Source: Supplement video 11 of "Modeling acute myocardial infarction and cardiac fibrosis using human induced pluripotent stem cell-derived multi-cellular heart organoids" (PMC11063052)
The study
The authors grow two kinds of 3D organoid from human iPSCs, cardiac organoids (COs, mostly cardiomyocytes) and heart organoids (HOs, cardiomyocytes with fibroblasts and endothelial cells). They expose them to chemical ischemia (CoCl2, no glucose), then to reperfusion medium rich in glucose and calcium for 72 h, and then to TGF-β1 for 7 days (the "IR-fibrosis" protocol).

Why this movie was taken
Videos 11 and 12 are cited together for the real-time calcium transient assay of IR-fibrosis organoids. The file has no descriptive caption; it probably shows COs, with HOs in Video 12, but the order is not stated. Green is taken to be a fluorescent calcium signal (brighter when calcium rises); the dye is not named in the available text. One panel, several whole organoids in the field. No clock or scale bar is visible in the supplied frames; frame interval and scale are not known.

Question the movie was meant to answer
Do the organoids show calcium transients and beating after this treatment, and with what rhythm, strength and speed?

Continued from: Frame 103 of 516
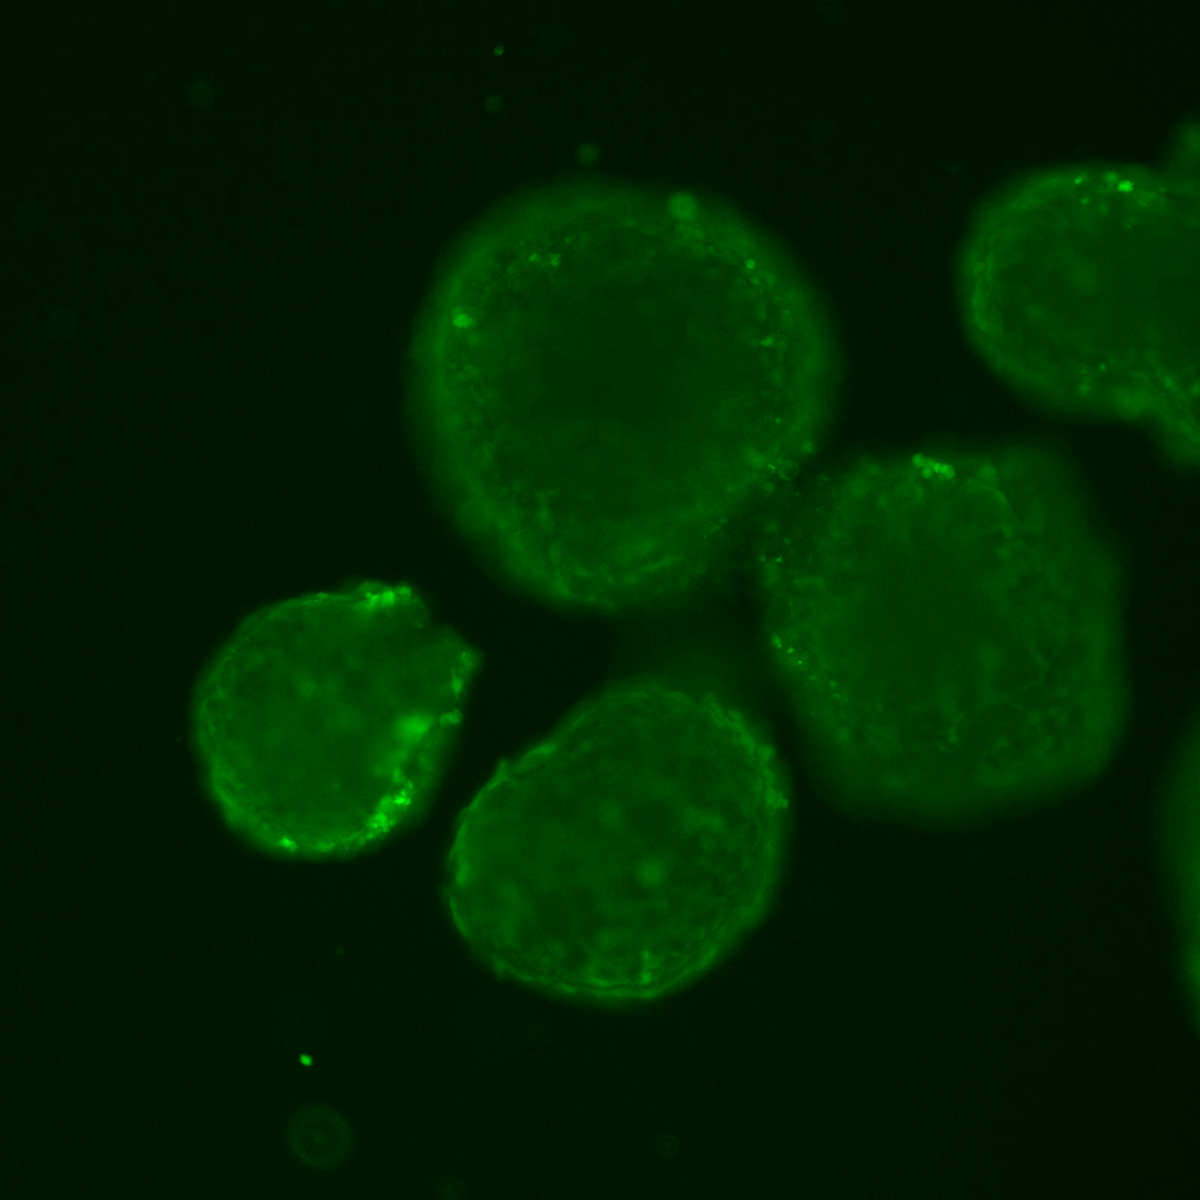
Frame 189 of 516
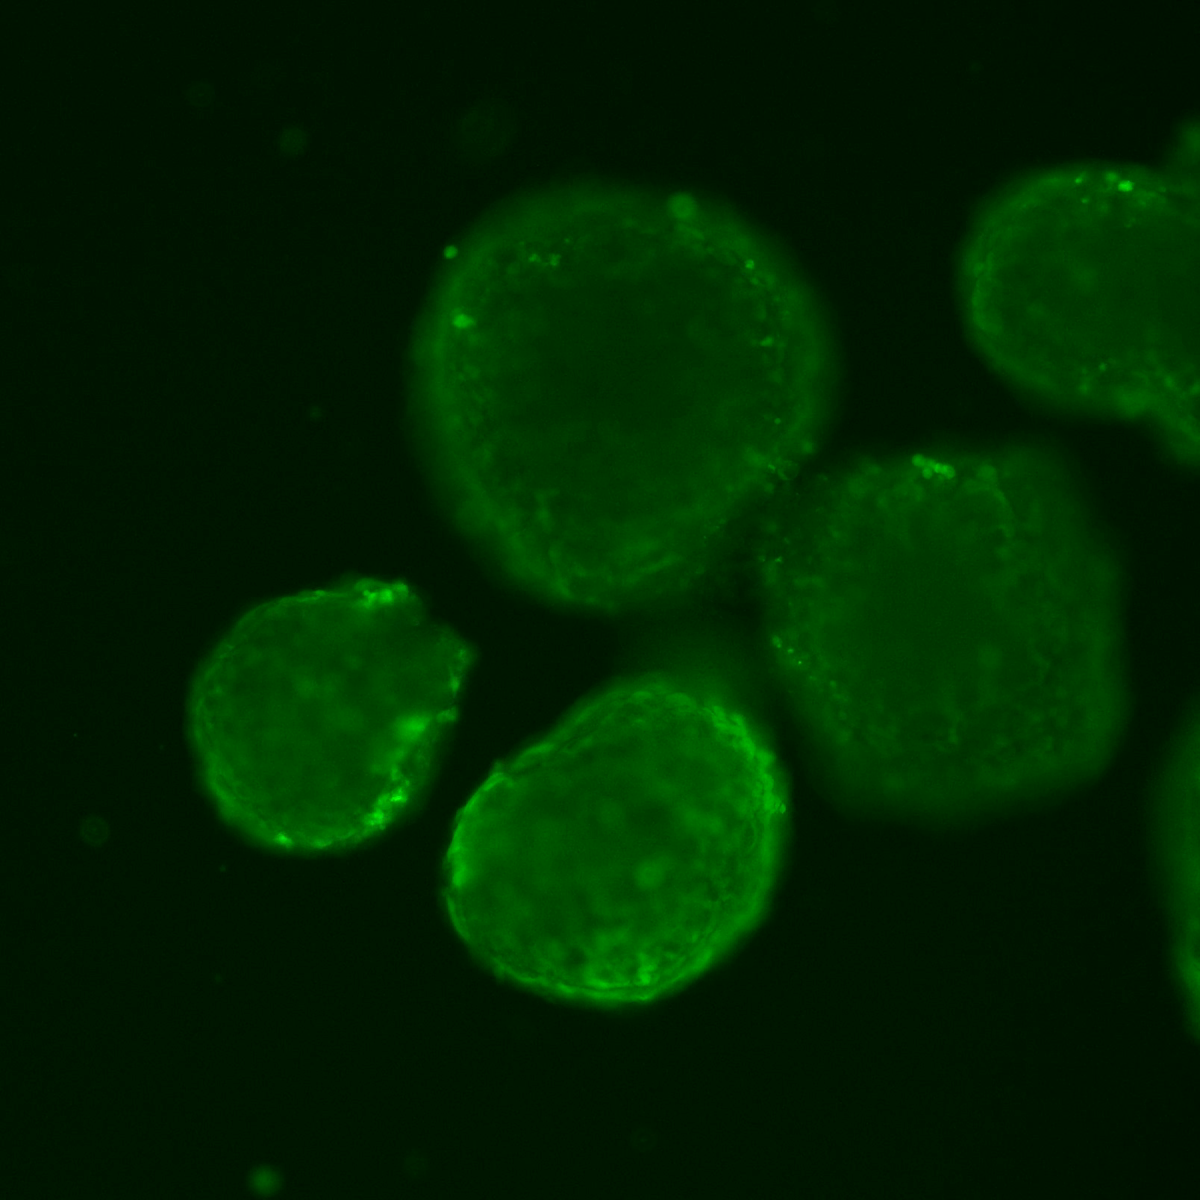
The beating organoids keep cycling at their own rates: about every 21 frames in the round one, 19 in the oval and 16 in the edge organoid. The round one still roughly doubles its signal with each beat and returns close to its earlier resting level, which has sunk only by the slight amount seen in the silent organoids, so clearance still matches calcium entry and release. Its latest completely sampled transient rises steeply and fades in graded steps within about ten frames, again rising first on the flank facing the notched and oval organoids.

The oval has overtaken the round one. The two rise together near frame 109, then the oval leads by a few frames at each beat, and now it is high, between peak and clearance, while the round one rests. A slightly faster pacemaker with no link to its neighbour would drift ahead in this way.

The edge organoid peaks close to the last two oval beats, but its shorter interval makes that a passing coincidence. The notched organoid shifts slightly without a calcium rise, which fits passive drift; it, the polygonal and the upper organoids still appear quiescent.

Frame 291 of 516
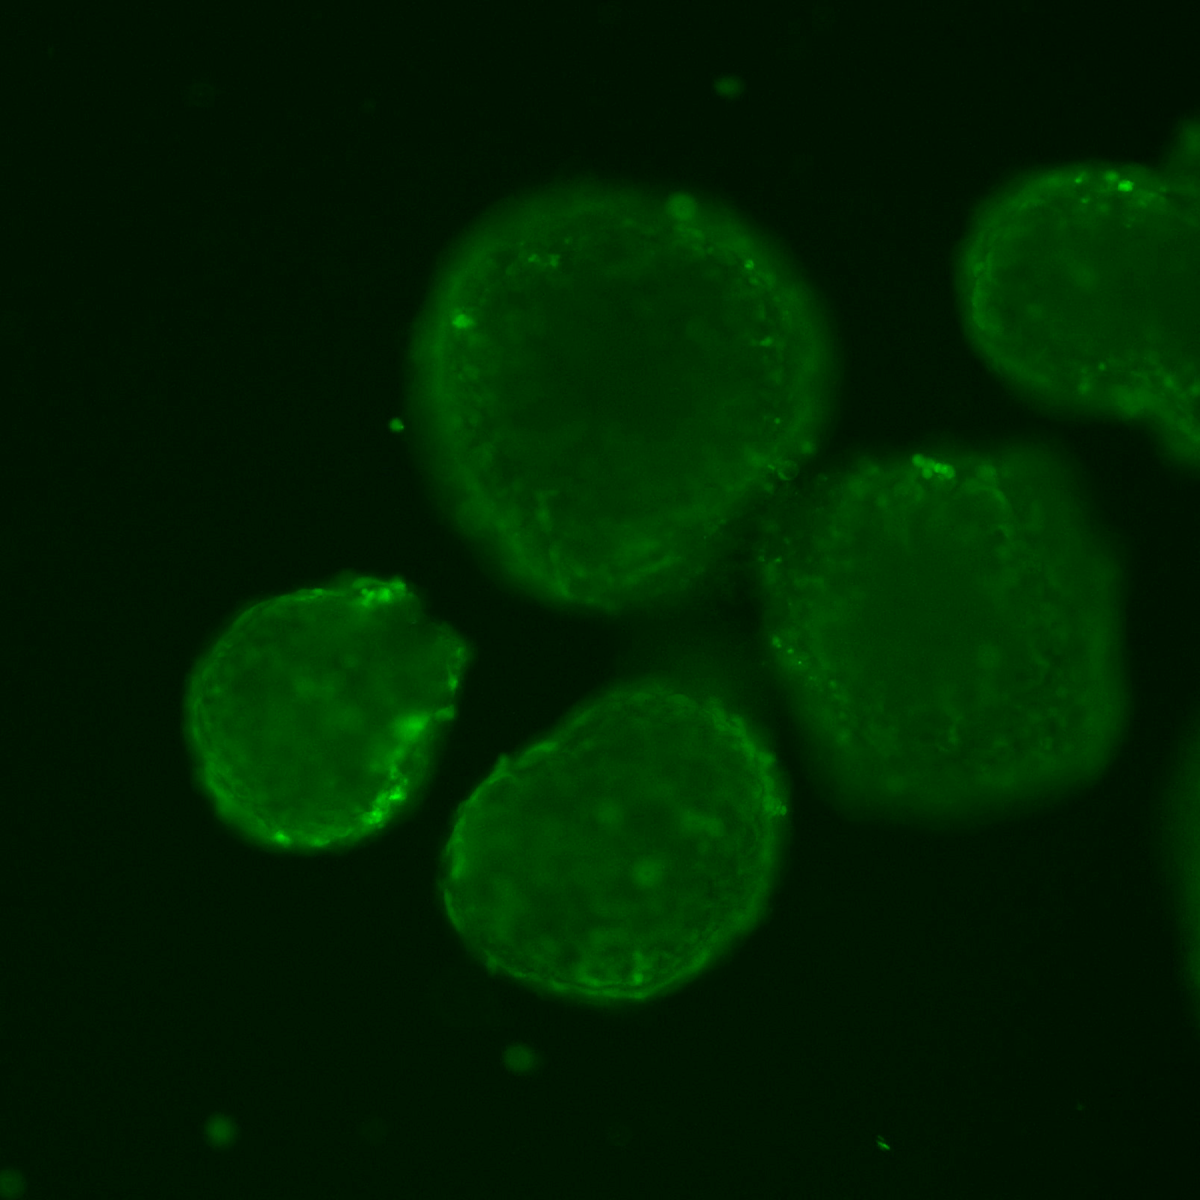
The round and oval organoids are still completing calcium cycles, so their pacemaking and store refilling have outlasted another hundred or so frames of recording. The round one is caught high while the oval rests, is partly cleared when the oval fires, and then returns to rest. That high level is one image repeated for about a dozen frames, so it does not show a prolonged transient. Resting signal has slipped by about as much as in the silent organoids, as bleaching would cause, and the round organoid's rise is slightly smaller relative to rest than before.

The oval's lead over the round organoid has grown from a few frames to around half a cycle, so they again almost alternate. A steadily widening gap is what two unlinked pacemakers with slightly different intervals produce. The oval now clears its calcium gradually while the round one stays at rest.

The edge organoid brightens shortly after the oval and dims alongside it; its own shorter interval makes this likelier to be chance than coupling. The notched, polygonal and upper organoids still show no clear transient.

The bright particle beside the round organoid came in from the surrounding medium and slid along the tissue's outline, so it is loose debris or a floating cell and not a cell lost from this organoid. The fixed bright point in the flank stays in place.

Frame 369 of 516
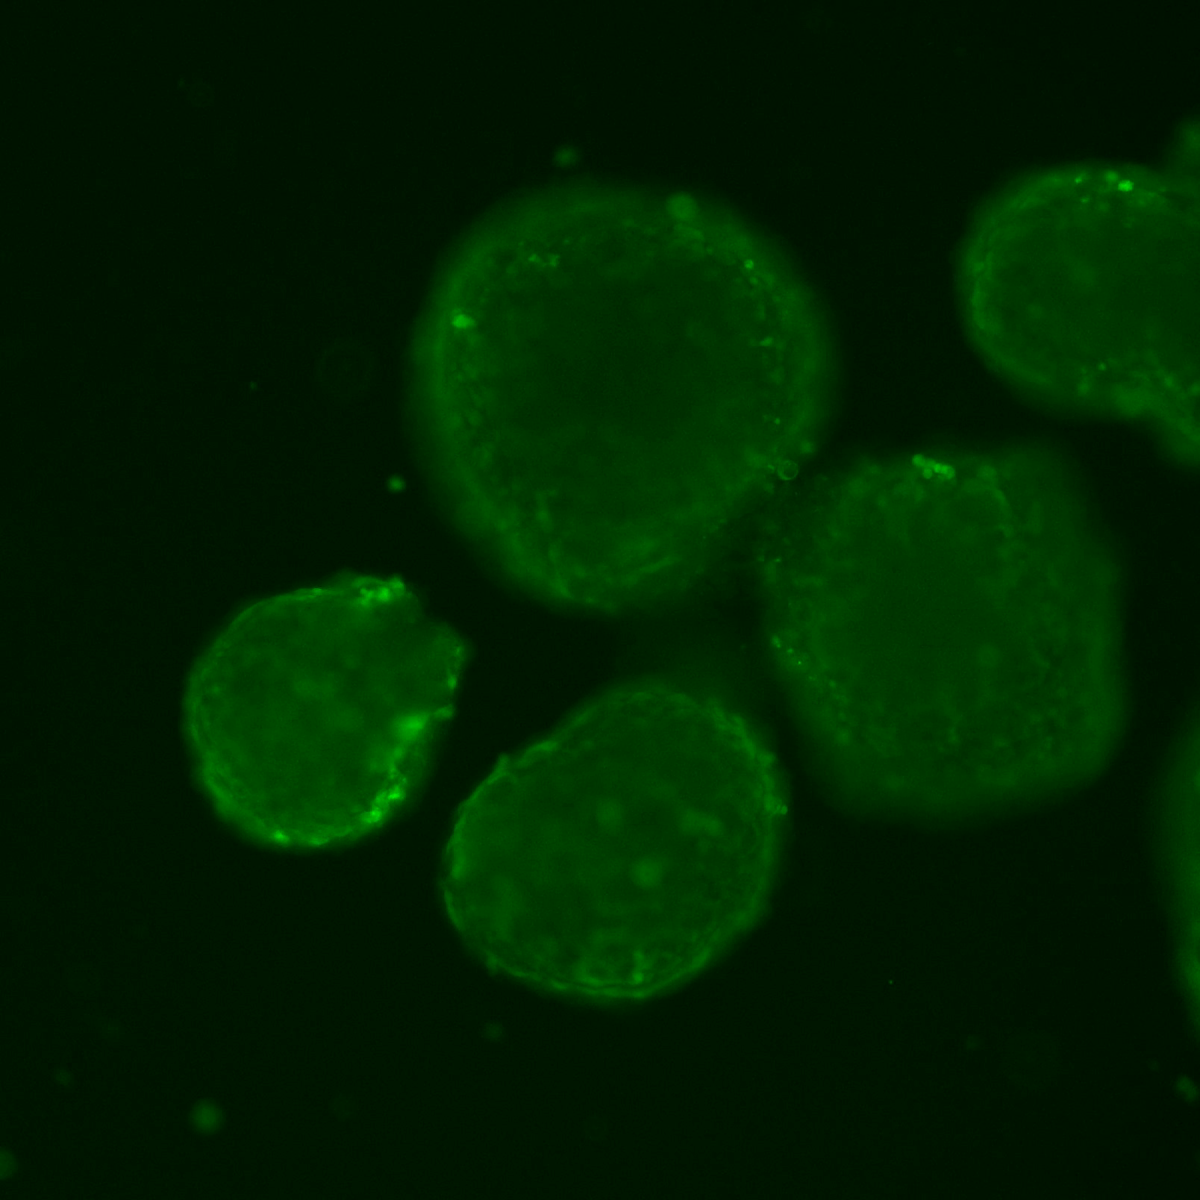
The round and oval organoids still run complete calcium cycles. Their resting signals have sunk by a little over a tenth since the start, and the silent organoids have faded by about the same proportion, so this is most simply bleaching and not a fall in diastolic calcium. Each beat also adds slightly less signal relative to rest than at the beginning, which could be weaker release or the changing share of calcium-insensitive background light.

In the latest beat both organoids are high together after a sampling gap and then clear together, the oval a little more slowly. Having been near alternation, they have come back almost into step, as independent pacemakers with drifting phase would. The round organoid's high level in this beat is a single repeated image, so it cannot show a sustained plateau; the decline that follows is properly sampled, steep at first and then tailing to rest.

The edge organoid fires before and after this beat while both others rest, consistent with its own faster rhythm and against coupling to the oval. The notched, polygonal and upper organoids remain without a clear transient. The loose particle drifts farther past the round organoid, while the fixed flank point stays in its tissue.

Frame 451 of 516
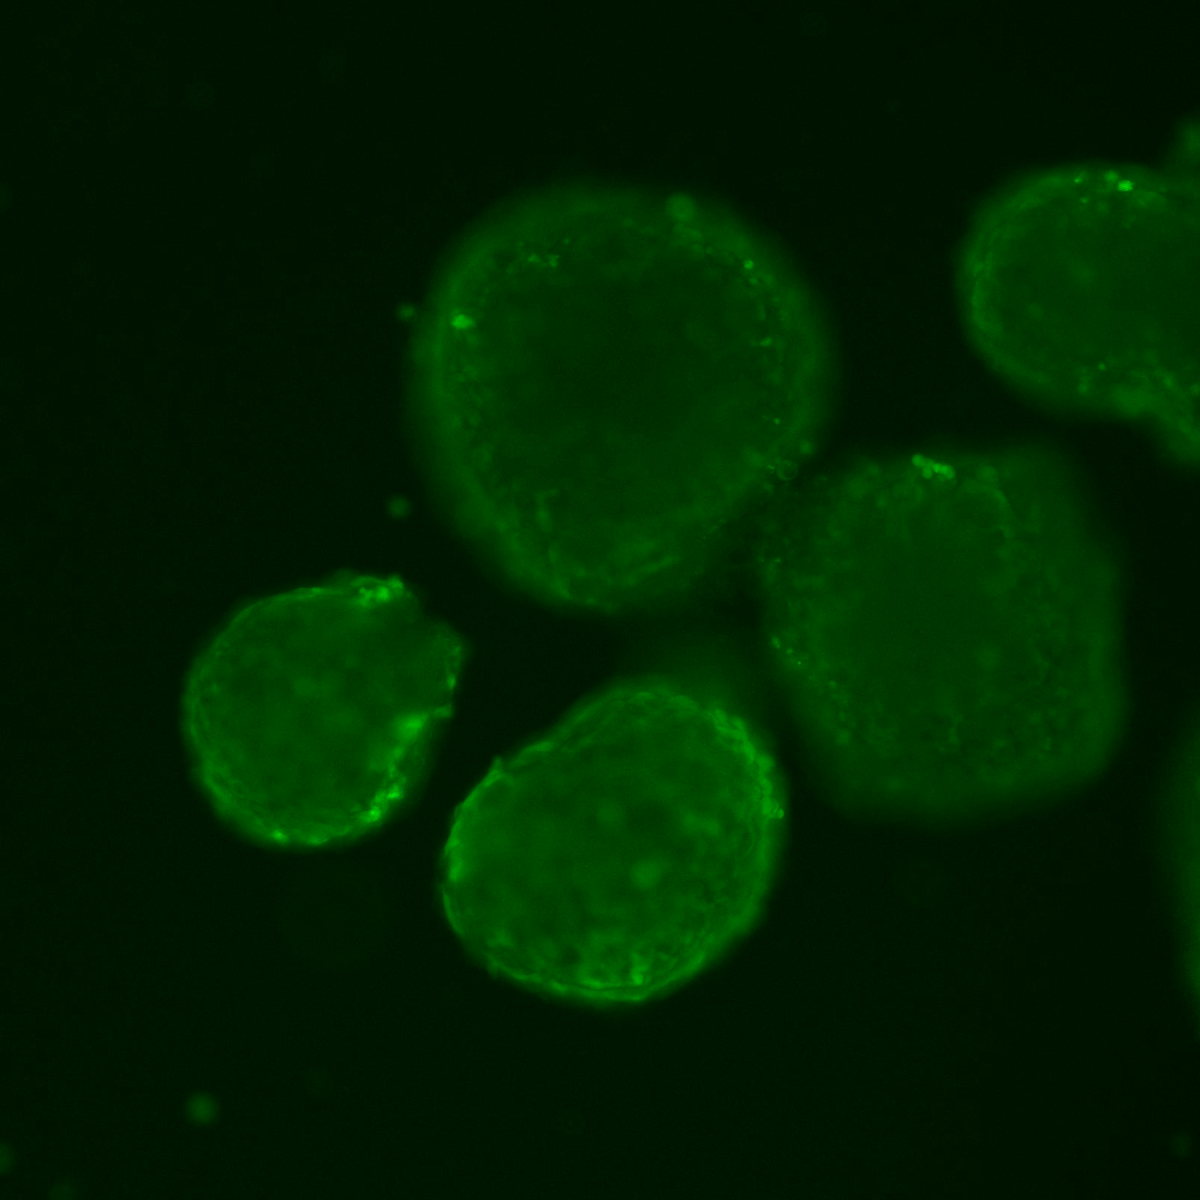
The round and oval organoids still cycle late in the recording, so their pacemaking and store refilling remain intact, but their transients have become smaller relative to rest than in the early beats. Dye bleaching over a fixed background could produce this, as could reduced release, and the movie cannot separate them. The oval now holds high calcium while the round one rests.

After rising together near frame 374, the oval again pulls ahead: it leads by about three frames near 392, and in the preceding beat it was back near rest when the round one was high. This repeats the earlier sequence of coincidence followed by separation, which two slightly different, unlinked pacemakers would generate. Several images in this stretch are repeated for seven to ten frames, so the oval's apparently sudden fall there spans a sampling gap and says nothing about faster relaxation.

The oval's discrete inner patches stand out at rest and less so during a transient, because they keep roughly the same excess over tissue that brightens around and above or below them. They probably add a constant signal from dye-rich, dying or non-cardiomyocyte cells. The notched, polygonal and upper organoids still show no clear transient.

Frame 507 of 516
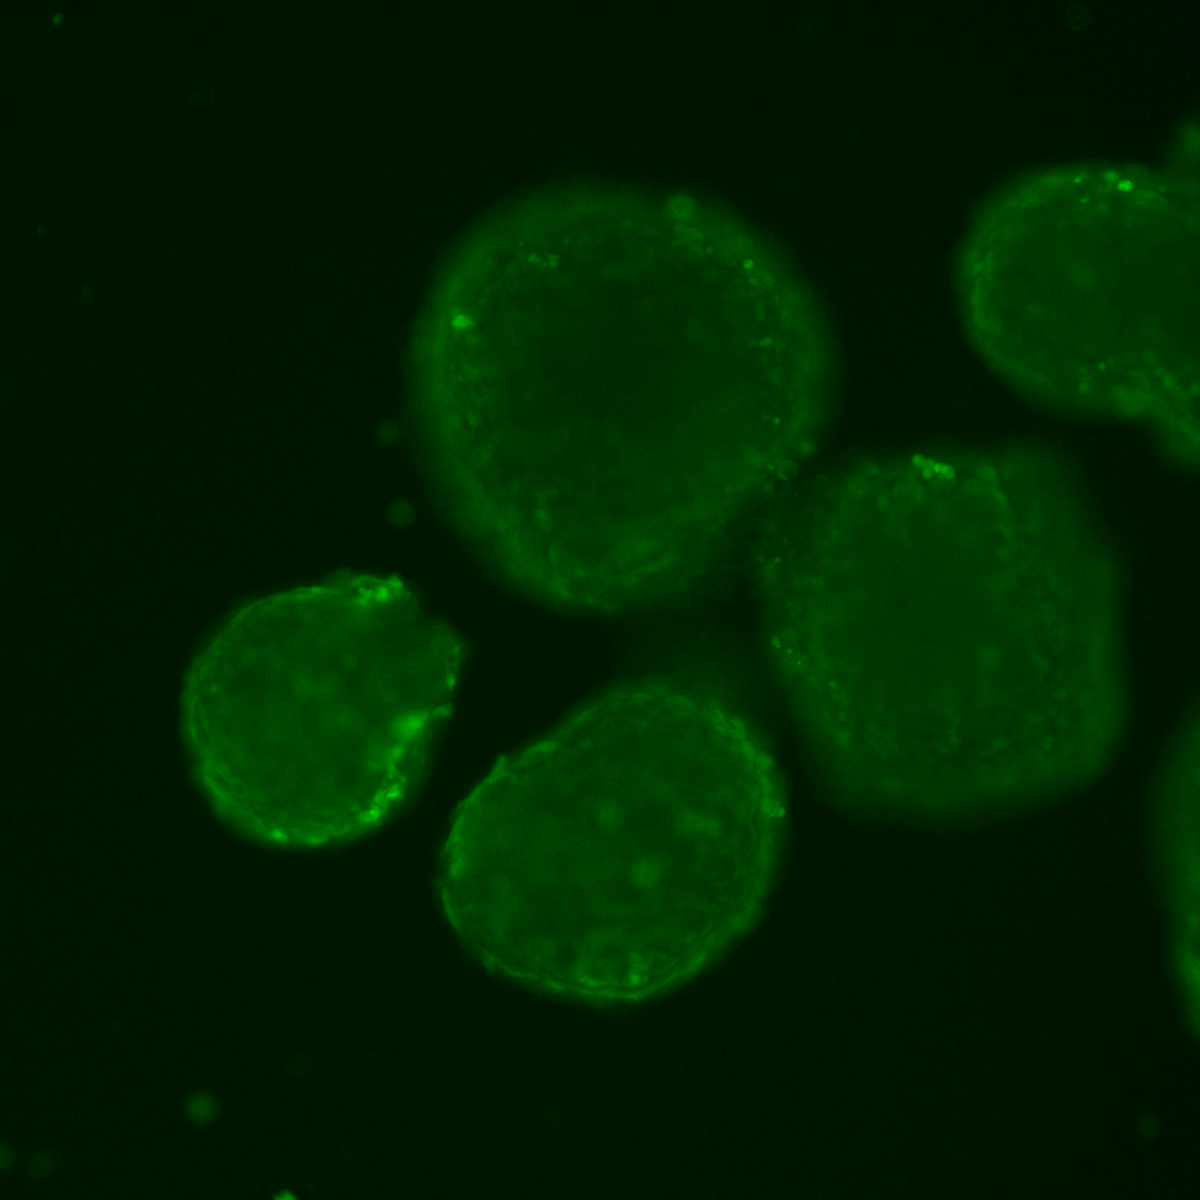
The beating organoids reach the end of the recording with their calcium cycle intact. The round one goes from rest to a full, rim-wide transient between successive images, stays equally high in two of them, has lost about half its signal by the next and then falls back to rest. Fast release, a short plateau and graded clearance fit a broad transient, perhaps because a long action potential keeps L-type channels open, though a slow dye could also hold the signal up. Its rise above rest is about a fifth smaller, relative to rest, than in early beats, so the rhythm is preserved better than the size of the calcium signal; bleaching over a fixed background may explain some of this.

The oval fires as the round one clears, and it was also high during the round one's preceding decline. They have thus returned to something like their opening phase relation, as independent pacemakers with similar intervals can. The oval's last transient seems brief only because the final image stands for the last ten frames.

The edge organoid again brightens and bulges farther into view in that image, consistent with its own beat. The notched, polygonal and upper organoids show no clear transient. Excitability therefore survives in some organoids, but without an untreated control their silence cannot be blamed on injury or TGF-β1.

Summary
These human iPSC-derived cardiac microtissues still make spontaneous calcium transients after the injury and TGF-β1 protocol. In known cardiomyocyte biology, pacemaker depolarisation opens L-type channels, ryanodine receptors release stored calcium, and SERCA and the sodium-calcium exchanger clear it. Three organoids beat, each at its own steady interval: about 20.4 frames in the round one (about 25 transients), 18.8 in the oval and 16.2 in the edge organoid. The oval therefore gains on the round one, coinciding near frames 109 and 353–374 and nearly alternating in between, as unlinked pacemakers would. In sampled upstrokes of the round organoid the flank facing the notched and oval organoids leads and the opposite flank follows, suggesting a stable leading site and conduction through gap junctions. The notched, polygonal and cropped upper organoids show no transient: after neighbours' light is removed, no patch rises more than about 3%, while the same measure finds about 24% in a typical patch of the oval.

The 516 frames hold only 166 distinct images, mostly repeated two or three times but sometimes up to twelve (for example frames 3–10, 267–278, 301–312, 431–440 and 507–516). Broad bands at these holds are not calcium plateaus, and abrupt changes beside them are not fast kinetics.

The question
The movie answers it largely in relative terms. Transients persist throughout, with regular rhythm in all three active organoids. Dim or narrow bands in the kymograph near frames 191, 233, 335 and 416 keep to the rhythm, so they reflect sampling and not weak or missed beats. Beating is present: surface cells move by about 0.5% of the round organoid's width and 1% of the oval's in every well-sampled beat, one to two and a half frames after calcium. Contraction starting after the calcium rise is also found in other iPSC cardiomyocytes (PMC5754453). Strength is not fully stable: the rise relative to rest falls by about a fifth in the round organoid and more in the oval, while resting signal fades about as much as in the silent organoids. Bleaching explains the resting fade, but reduced release is not excluded for the smaller rise. The signal stays above half-height for about seven frames in the round organoid and nine in the oval. Absolute rate, force and speed cannot be determined without frame timing, calibration and an untreated control.

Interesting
1. The polygonal organoid stays silent while the round one, which appears to border it, fires about 25 times. It may lack pacemaking, excitability or enough cardiomyocytes, and any contact does not conduct. Silence is fairly certain, its cause is not. Field pacing, then caffeine to test calcium stores, and troponin, vimentin and connexin-43 staining in treated and untreated organoids would separate these.

2. Discrete inner patches in the oval keep a roughly constant excess over tissue that brightens around them. They could be dying, non-cardiomyocyte or dye-rich cells adding a fixed signal. I am only moderately sure they do not cycle, because light from cells above and below mixes in. Confocal calcium imaging with a viability dye and later cell-type staining would identify them.

3. Calcium roughly doubles the round organoid's signal, yet its surface moves by only about half a percent of its width. Stiff matrix or weak myofilaments could limit shortening, but out-of-plane motion could hide it, so I have low confidence in either cause. Simultaneous force and calcium recording, with collagen staining and stiffness measurements, would test this.

